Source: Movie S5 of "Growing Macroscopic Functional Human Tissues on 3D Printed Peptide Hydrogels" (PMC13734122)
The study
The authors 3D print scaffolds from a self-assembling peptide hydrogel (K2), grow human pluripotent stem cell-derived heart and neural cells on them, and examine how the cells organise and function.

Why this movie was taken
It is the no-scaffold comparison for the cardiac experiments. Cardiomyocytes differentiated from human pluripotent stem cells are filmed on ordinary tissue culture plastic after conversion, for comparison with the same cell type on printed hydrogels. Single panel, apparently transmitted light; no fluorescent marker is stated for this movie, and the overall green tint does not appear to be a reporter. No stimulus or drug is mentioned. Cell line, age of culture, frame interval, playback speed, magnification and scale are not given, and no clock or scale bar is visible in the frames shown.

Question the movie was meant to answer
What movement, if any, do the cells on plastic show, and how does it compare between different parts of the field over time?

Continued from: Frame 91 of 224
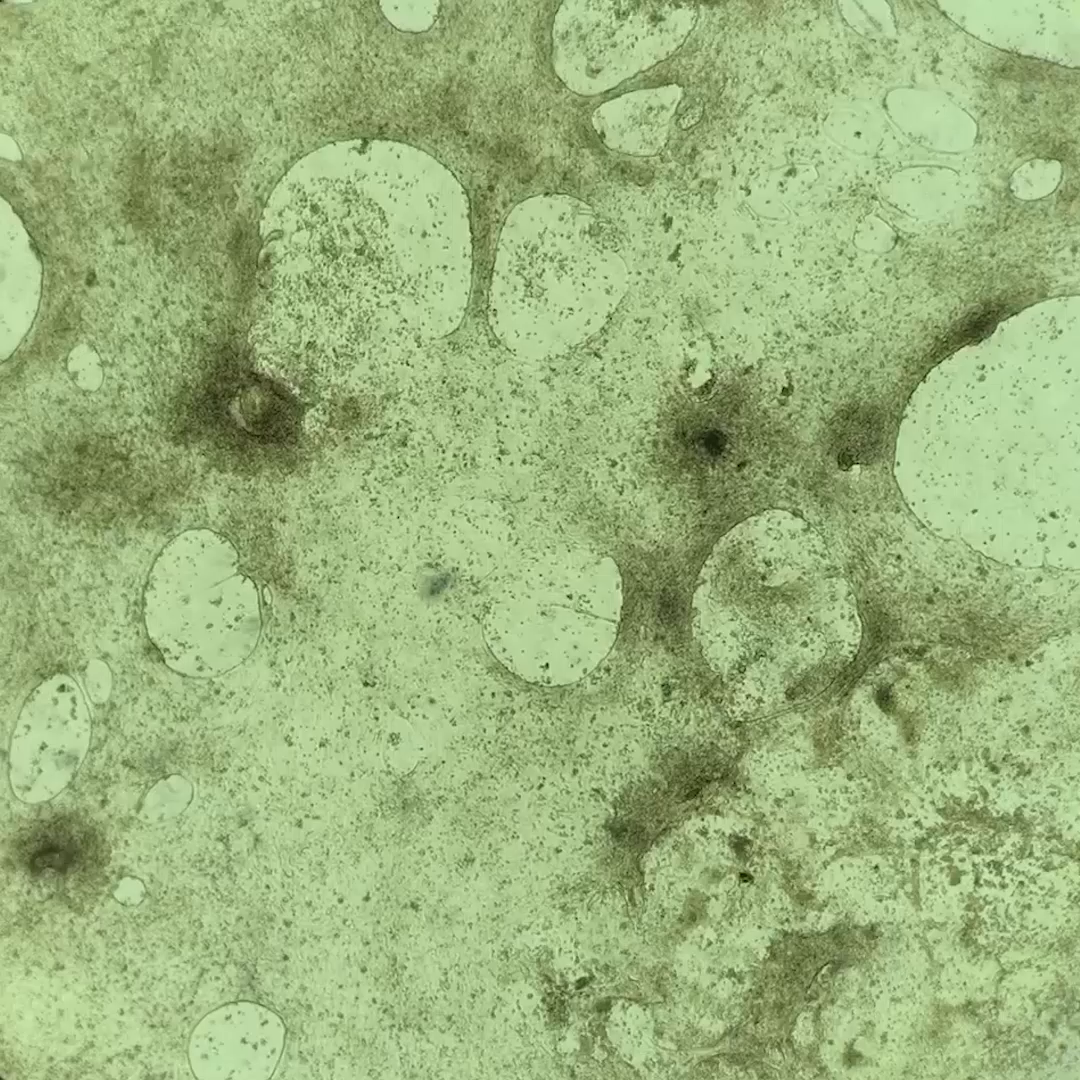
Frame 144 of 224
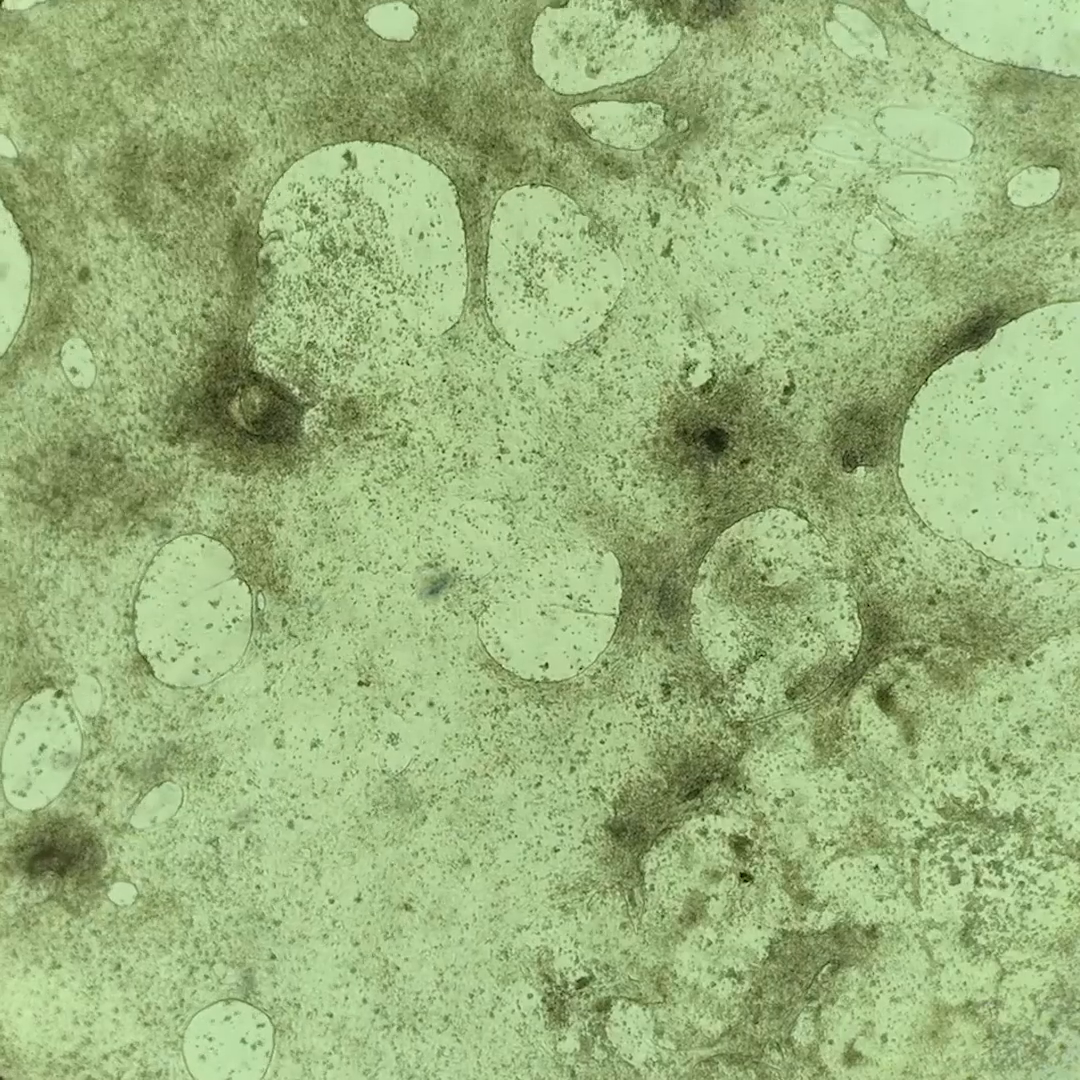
The cardiomyocyte sheet keeps a steady beat, with a cycle still about 24 frames long. At matching phases of successive beats, gaps and dense patches return to almost the same places, so there is no visible tearing, net retraction or loss of stroke. The positions that differ from the previous frame reflect a slightly later phase.

The order of regions holds, with more detail. The far-left tissue begins creeping inward while the upper-left gap's rim is still high, before both move abruptly. The patch beside the left knot darkens most at the inward peak, as compacting myocytes would. Then, as the rim rebounds, tissue along the upper border moves in, bringing a dense patch into view and flattening a small gap. This staggered shortening and stretching would fit slow or circuitous conduction, but mechanical coupling alone could produce similar lags.

One lasting change appears: a debris clump that had ridden on the upper-left rim loses contact with it by about frame 103. On the next outward strokes the clump lags further behind, although the returning rim still pushes it back. Repeated beating has probably worn through its attachment. The ragged lower-right tissue remains still.

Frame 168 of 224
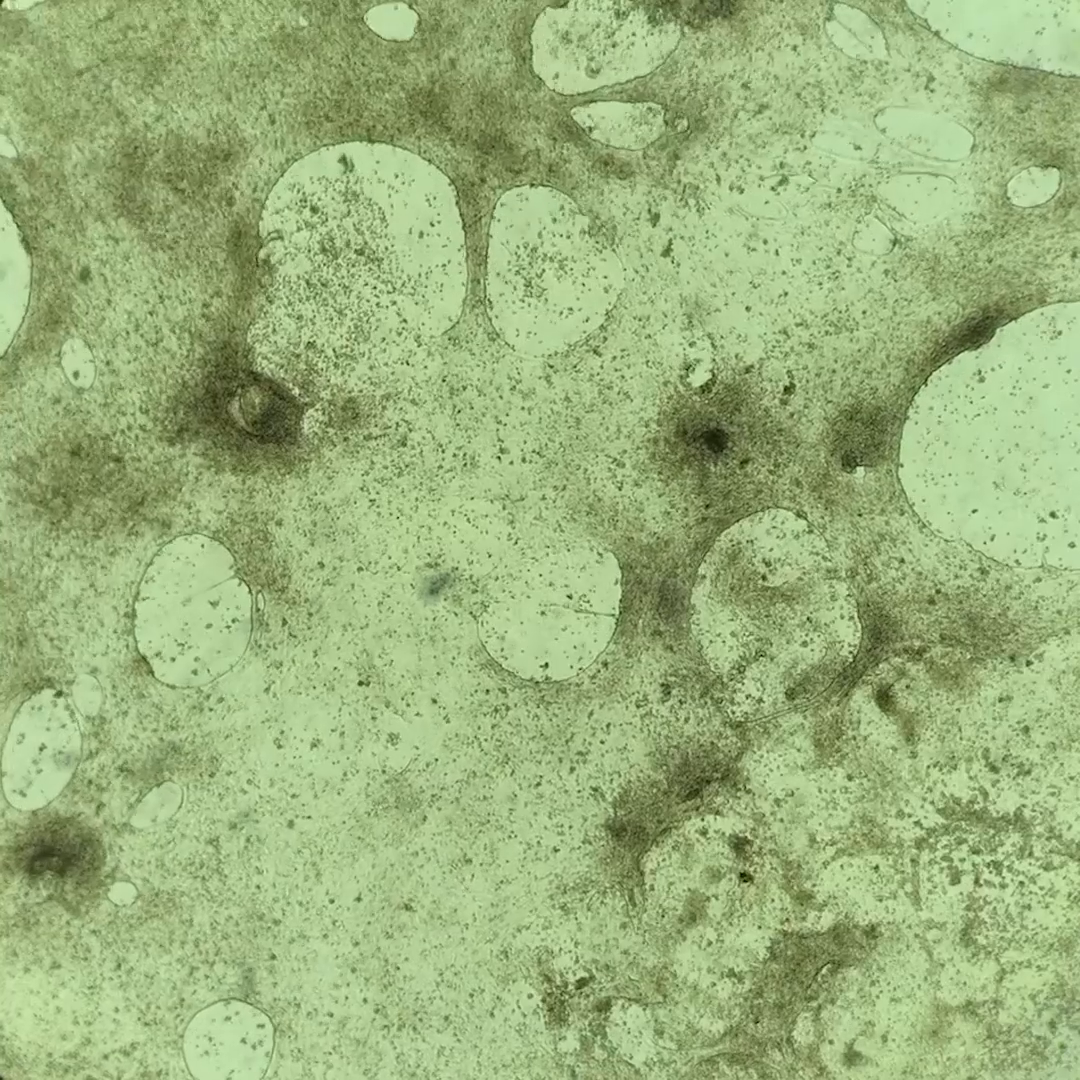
The cardiomyocyte sheet is in essentially the same mechanical state one 24-frame cycle later. Gaps, dense patches and knots regain nearly the same places, so the rhythm stays regular and the tissue shows no tearing, net retraction or loss of stroke. The upper-left rim climbs and then holds, the right-hand rim rises and falls, and finally the upper-left rim drops abruptly as the far-left tissue moves inward, so the regional order is unchanged.

This beat adds detail on the right. As the big gap's rim rises, the flat gaps near the upper border become rounder, a small one beneath them narrows to a slit, and the tissue around the right-hand knot pales while its crescent gap lengthens. The knot's surroundings therefore look stretched by pull from elsewhere, then darken as the rim returns. That darkening could be elastic recoil or the knot's own later contraction; without a calcium signal the two cannot be separated. The ragged lower-right tissue remains still.

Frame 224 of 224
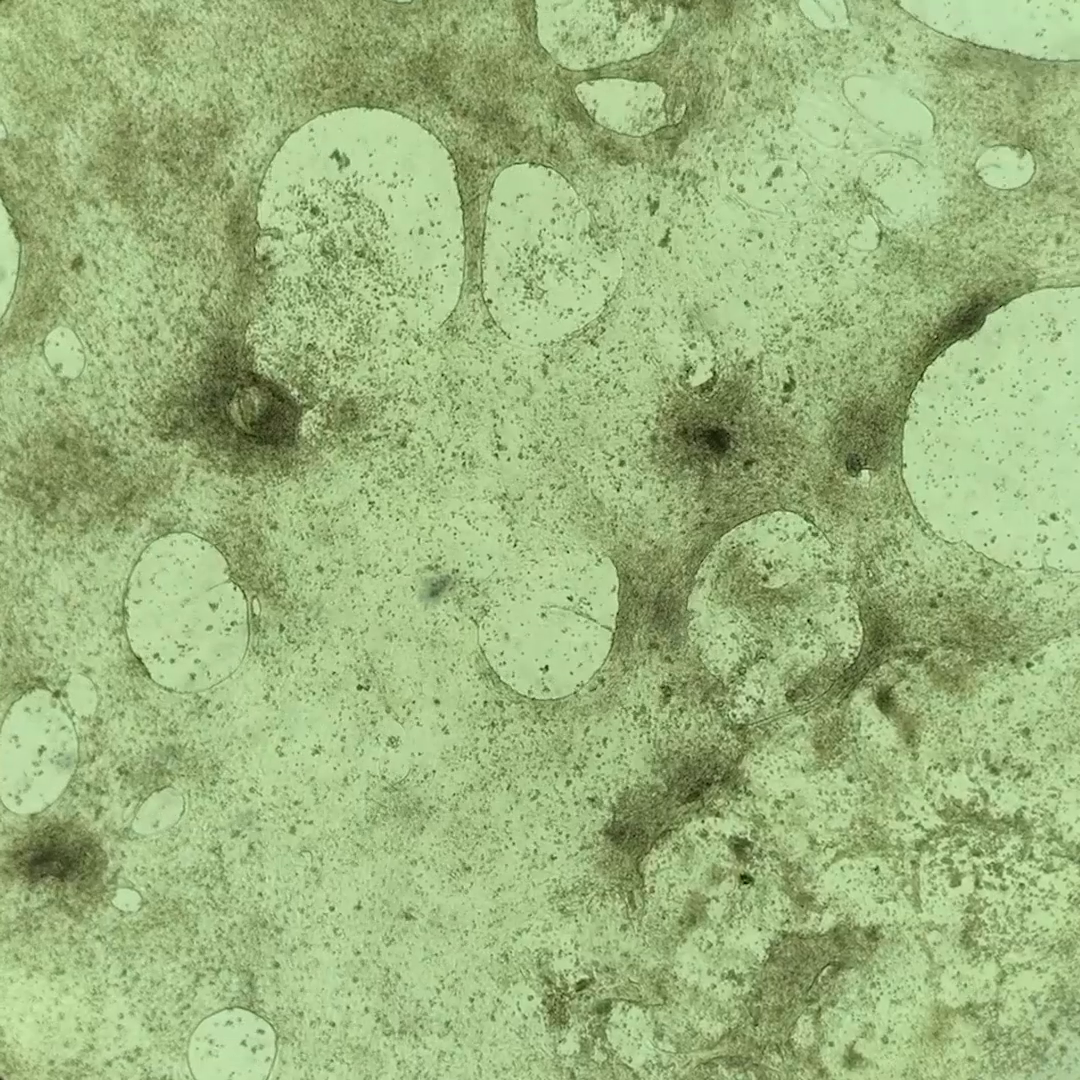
The cardiomyocyte sheet beats steadily to the end of the movie. Gaps, knots and dense patches again return to nearly the same places after about 24 frames, and the regional order is unchanged. The sheet shows no visible tearing, fatigue or net retraction on plastic. What does not return is the debris clump shed by the upper-left rim, which is left further inside the gap with each outward stroke.

The movie ends during the outward phase, so the tissue's differences from the previous frame reflect phase. The upper-left gap's rim has climbed about two-thirds of its stroke, the far-left tissue has slid outward, and the compacted patch below it, beside the left knot, has spread and paled, as relaxing myocytes would. The central gap's lower rim also slides outward past a stationary speck, so the sheet there is moving over the plastic.

Motion is therefore widespread but uneven: largest along the upper and left tissue, smaller at the right-hand knot, and absent in the ragged lower-right tissue. One coupled rhythm remains the likeliest explanation, though conduction delay and mechanical dragging cannot be separated without voltage or calcium signals.

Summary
Pluripotent stem cell-derived cardiomyocytes on plastic form a contractile sheet interrupted by smooth-edged gaps. The sheet beats without visible interruption from frame 1 to 224, with a steady cycle of about 24 frames. The big right-hand gap's upper rim makes nine complete outward excursions, peaking near frames 13, 37, 61 and so on, and starts a tenth at the end.

Within each beat, the upper-left rim climbs, the right-hand rim rises and falls, and then the upper-left rim drops as the far-left tissue swings inward. Frames 1, 73 and 146 match closely, so the sheet recovers elastically.

The upper-left rim drops in about four frames and climbs over about twelve, so its inward stroke is probably contraction. The right rim moves equally fast both ways but holds its inward position for much of each cycle. This is probably its rest position, with tissue near or beyond the upper border pulling it outward.

In cardiomyocytes generally, electrical excitation releases calcium and shortens sarcomeres, and junctions spread the pull. This movie shows only the resulting movement.

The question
The cells on plastic show regular, unprompted cyclic motion, as spontaneous beating would produce. Frames 1–26 show one full cycle, and the stroke of each rim stays constant through all later beats. Displacement is largest along the upper and left tissue, where the gap rims travel about 5–7% of the field's width, and smaller around the right-hand knot (1–2%). The left knot and ragged lower-right tissue stay almost still (compare frames 1 and 13). Regions reverse at different times but keep the same order, with no visible fatigue, tearing or net retraction.

The movie answers the movement and regional comparison clearly. It only partly identifies which regions actively shorten, and it gives no beat rate because the frame interval is unknown. It cannot by itself show how hydrogel changes beating.

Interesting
1. Regions move in a fixed sequence, partly out of phase: the right rim's outward stroke leads the upper-left rim's drop by about ten frames, over 40% of the cycle. In other stem cell-derived cardiomyocyte monolayers on rigid plastic or glass, regions contract in complex, multiphasic patterns although their action potentials are identical, and this largely disappears after detachment or on soft hydrogel (PMC9299844). Uneven adhesion, with shortening cells stretching their neighbours, may therefore explain the stagger; slow conduction or re-entry could too. The stagger is certain; its cause is not. Optical voltage or calcium mapping alongside motion tracking, then a myosin inhibitor such as blebbistatin, would show whether the delays persist without contraction.

2. The ragged lower-right tissue never moves with the beat, although its neighbours do. It may be dead, non-myocyte, uncoupled or firmly attached. I am confident of the stillness only. Viability dye, troponin, vimentin and connexin-43 staining, plus local pacing, would separate these.

3. A debris clump rides on the upper-left rim for four beats, loses contact by about frame 103, and is then left further behind with each outward stroke. A speck in the right-hand gap oscillates with that rim while most others stay fixed. Beating probably works debris loose; thin tethers to the rim or stirring of the medium could explain the remaining motion. Confidence is high for the separation, low for the cause. Tracer beads, membrane dye and reversible contraction block would test this.

